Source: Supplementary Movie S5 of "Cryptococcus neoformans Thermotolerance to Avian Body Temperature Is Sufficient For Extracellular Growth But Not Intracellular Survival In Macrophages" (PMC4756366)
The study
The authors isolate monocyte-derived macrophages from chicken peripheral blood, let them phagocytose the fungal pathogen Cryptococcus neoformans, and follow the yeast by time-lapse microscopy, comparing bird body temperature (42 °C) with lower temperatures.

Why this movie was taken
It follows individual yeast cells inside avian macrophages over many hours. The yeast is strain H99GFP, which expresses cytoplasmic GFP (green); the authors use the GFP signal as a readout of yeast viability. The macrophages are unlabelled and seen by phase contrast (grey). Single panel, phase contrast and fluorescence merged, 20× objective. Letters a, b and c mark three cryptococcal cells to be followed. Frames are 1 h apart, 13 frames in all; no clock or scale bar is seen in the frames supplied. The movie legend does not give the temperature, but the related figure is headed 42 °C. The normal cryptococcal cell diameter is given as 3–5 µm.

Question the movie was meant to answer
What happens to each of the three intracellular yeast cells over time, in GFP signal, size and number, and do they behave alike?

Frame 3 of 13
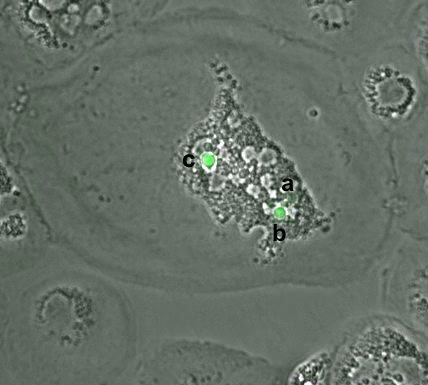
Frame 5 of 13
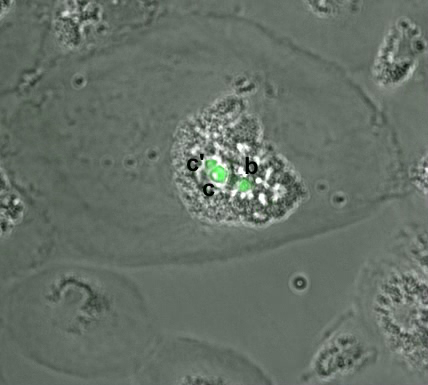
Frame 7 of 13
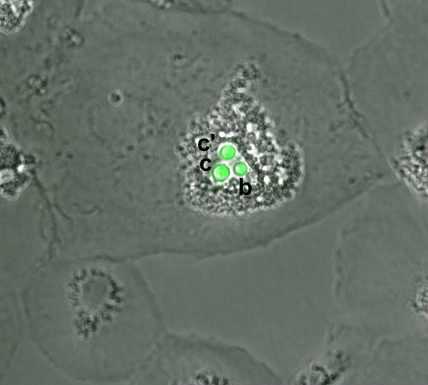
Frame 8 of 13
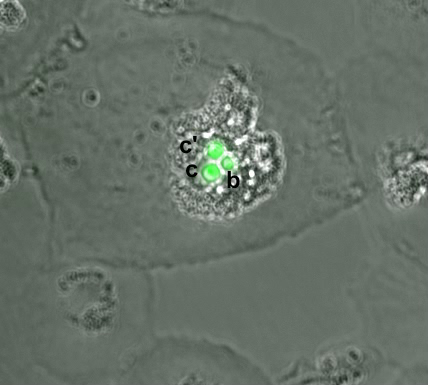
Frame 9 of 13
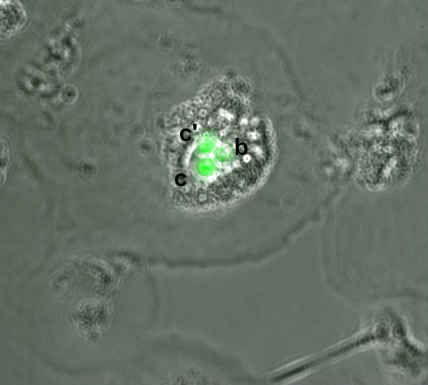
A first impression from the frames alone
Cell b grows without budding: growth and division may be uncoupled. Seen: b stays single for 12 h but ends visibly wider, about 1.4-fold between the similarly sharp frames 2 and 10, with most of the change between frames 4 and 7. It keeps GFP throughout. For a sphere that is roughly 2.7 times the volume, so 'unchanged' describes its number and GFP but not its size. Established: Cryptococcus can stop unbudded in G2 under stress, and warm culture can give enlarged arrested cells. Inference: b may be in a growing, non-dividing state, not dormant or dead. Alternatives are simple delay before a first bud, wall or osmotic swelling, or focus.

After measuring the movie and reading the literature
"Unchanged" yeast cell actually grew without budding
Inside a chicken macrophage, one yeast cell that the authors call unchanged widened by about 40–50% over the first half of the film, then stopped growing and never visibly budded, which fits the size increase without multiplication that the paper already reports for whole populations at bird body temperature.

The film follows three fluorescent yeast cells in one chicken macrophage. The legend says a is killed, b is "unchanged" and c enlarges and buds twice. What this film cannot test should come first: with no DNA marker, z-stack or longer follow-up, why b fails to bud is open. Everything about b rests on one cell.

What is seen is that b is not unchanged in size. Its phase outline goes from 9-10 pixels in frames 1-2 to 14.5 in frames 7 and 10, about 1.45-fold. No bud is visible in frames 7 and 10-13, and GFP persists. The rise is not smooth: frames 3-5 read 11.5, 10 and 9.5, and most of the increase falls between frames 5 and 7. It then plateaus.

Focus is the main rival. Blur never enlarged the fit in six test images. In Movie S2, real focus changes moved two round bodies by up to 20%, and failed fits read too small. The same measure recovers the published enlargement of c, which stays at 18-19 pixels in frames 7-11. Against this, c also rises between frames 6 and 7, and the ratio of b to c is nearly the same early and late. Focus may therefore contribute, but is unlikely to be the whole effect. Because b scales with c, and the paper accepts c's enlargement as real, b very probably enlarged too.

The clock is doubtful. Movie frames match stills of c published at about 0, 132, 234, 372, 448 and 610 minutes, and c's growth fits 1.5-2 hours per frame better than 1 hour. b thus probably stayed single for 18-24 hours rather than 12.

The behaviour is of a known kind. The paper reports larger intracellular yeast at 42 °C with falling numbers and better survival of larger cells. Its other figures do not measure b. Enlarged G2-arrested yeast are known from warm culture, unbudded G2 arrest from stress, and enlargement with poor proliferation from a mutant in mouse macrophages. What remains new is one cell's size trace and a correction to one legend word.

Delay before a first bud, a stress arrest and swelling all remain possible. c budded near 17 pixels, larger than b became, so delay is the simplest. The plateau leans towards a stall, and retained GFP leans against a dying cell. No comparable cell could be found in the two other movies opened. Growth without visible budding is supported for this cell; uncoupling as a regulated state is not shown.

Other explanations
Rivals 1-3 divide the case where b truly enlarged.
1) Delayed first bud or a cell short of budding size (about 0.4). For: c (1 of 1) budded only near 17 px, and b stopped near 14.5 px. Against: b does not grow further from frame 7 to 11; size alone does not decide, since c' read 18.5 px at frame 10 with no labelled bud of its own.
2) Stress arrest such as unbudded G2 (about 0.25). For: enlarged G2-arrested cells in warm culture, unbudded 2C cells under stress. Against: no DNA measure here; untested.
3) Osmotic or wall swelling (about 0.2). For: fast rise then plateau. Against: GFP retained, and c in the same host cell enlarged and budded. Not excluded.
4) Focus or contrast artefact as the whole effect (about 0.1). For: c shares part of the frame 6-7 rise, b/c is nearly constant, and focus drifts. Against: checks, c steady at 18-19 px in frames 7-11, and the published enlargement of c. It could supply 10-20% of the diameter.
5) Identity swap (about 0.05). For: b moves about 34 px between frames 4 and 5 and lies near c' in frame 7. Against: it is the only other bright cell up to frame 5, and swapping b with c' at frame 6-7 needs a larger jump (12 to 15.5 px).

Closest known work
PMC4756366 (source, opened) is nearest: same cell and experiment. Same: yeast enlarge inside avian macrophages at 42 °C while number falls. Differs: b is called unchanged and only c is traced.
PMC3642078 (opened, passages): nearest outside work. Same: enlarged, G2-arrested yeast in a subset of a 37 °C culture. Differs: agar culture, DNA measured, no macrophage, no trace of one cell.
PMC8510536 (opened, passages): unbudded G2 arrest in mouse lung and starvation; temperature by citation. Differs: no intracellular size trace.
PMC4363446 (opened, passages): plb1 mutant enlarges in J774 macrophages with poor proliferation and no noticeable further growth after 18 h; wild-type H99 mean diameter falls. Differs: mutant and mouse host.
PMC5471349 (abstract only): fluconazole inhibits budding and uncouples growth from nuclear division. Differs: drug.
Left as new: only the size trace of one wild-type cell, and a correction to one legend word and probably to the frame interval.

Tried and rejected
GFP area as the main size measure: brightness scaling, saturation and misregistration. Outer edge in frames 12-13: contrast reversed, b fit unstable. Granule autocorrelation as an inert ruler: not clean; first-minimum radius varied 3-5 px, with one failed reading. b/c ratio as a focus correction: nearly constant, so uninformative. S2 as a 42 °C repeat: yeast not identifiable after the stills; used only as a focus test. Second S1 tracker lost the cell, and the first was mis-seeded in early frames. Hidden bud in frame 11: explained by green-channel offset. S3 and S4 (37 °C vomocytosis, phase only) not opened.

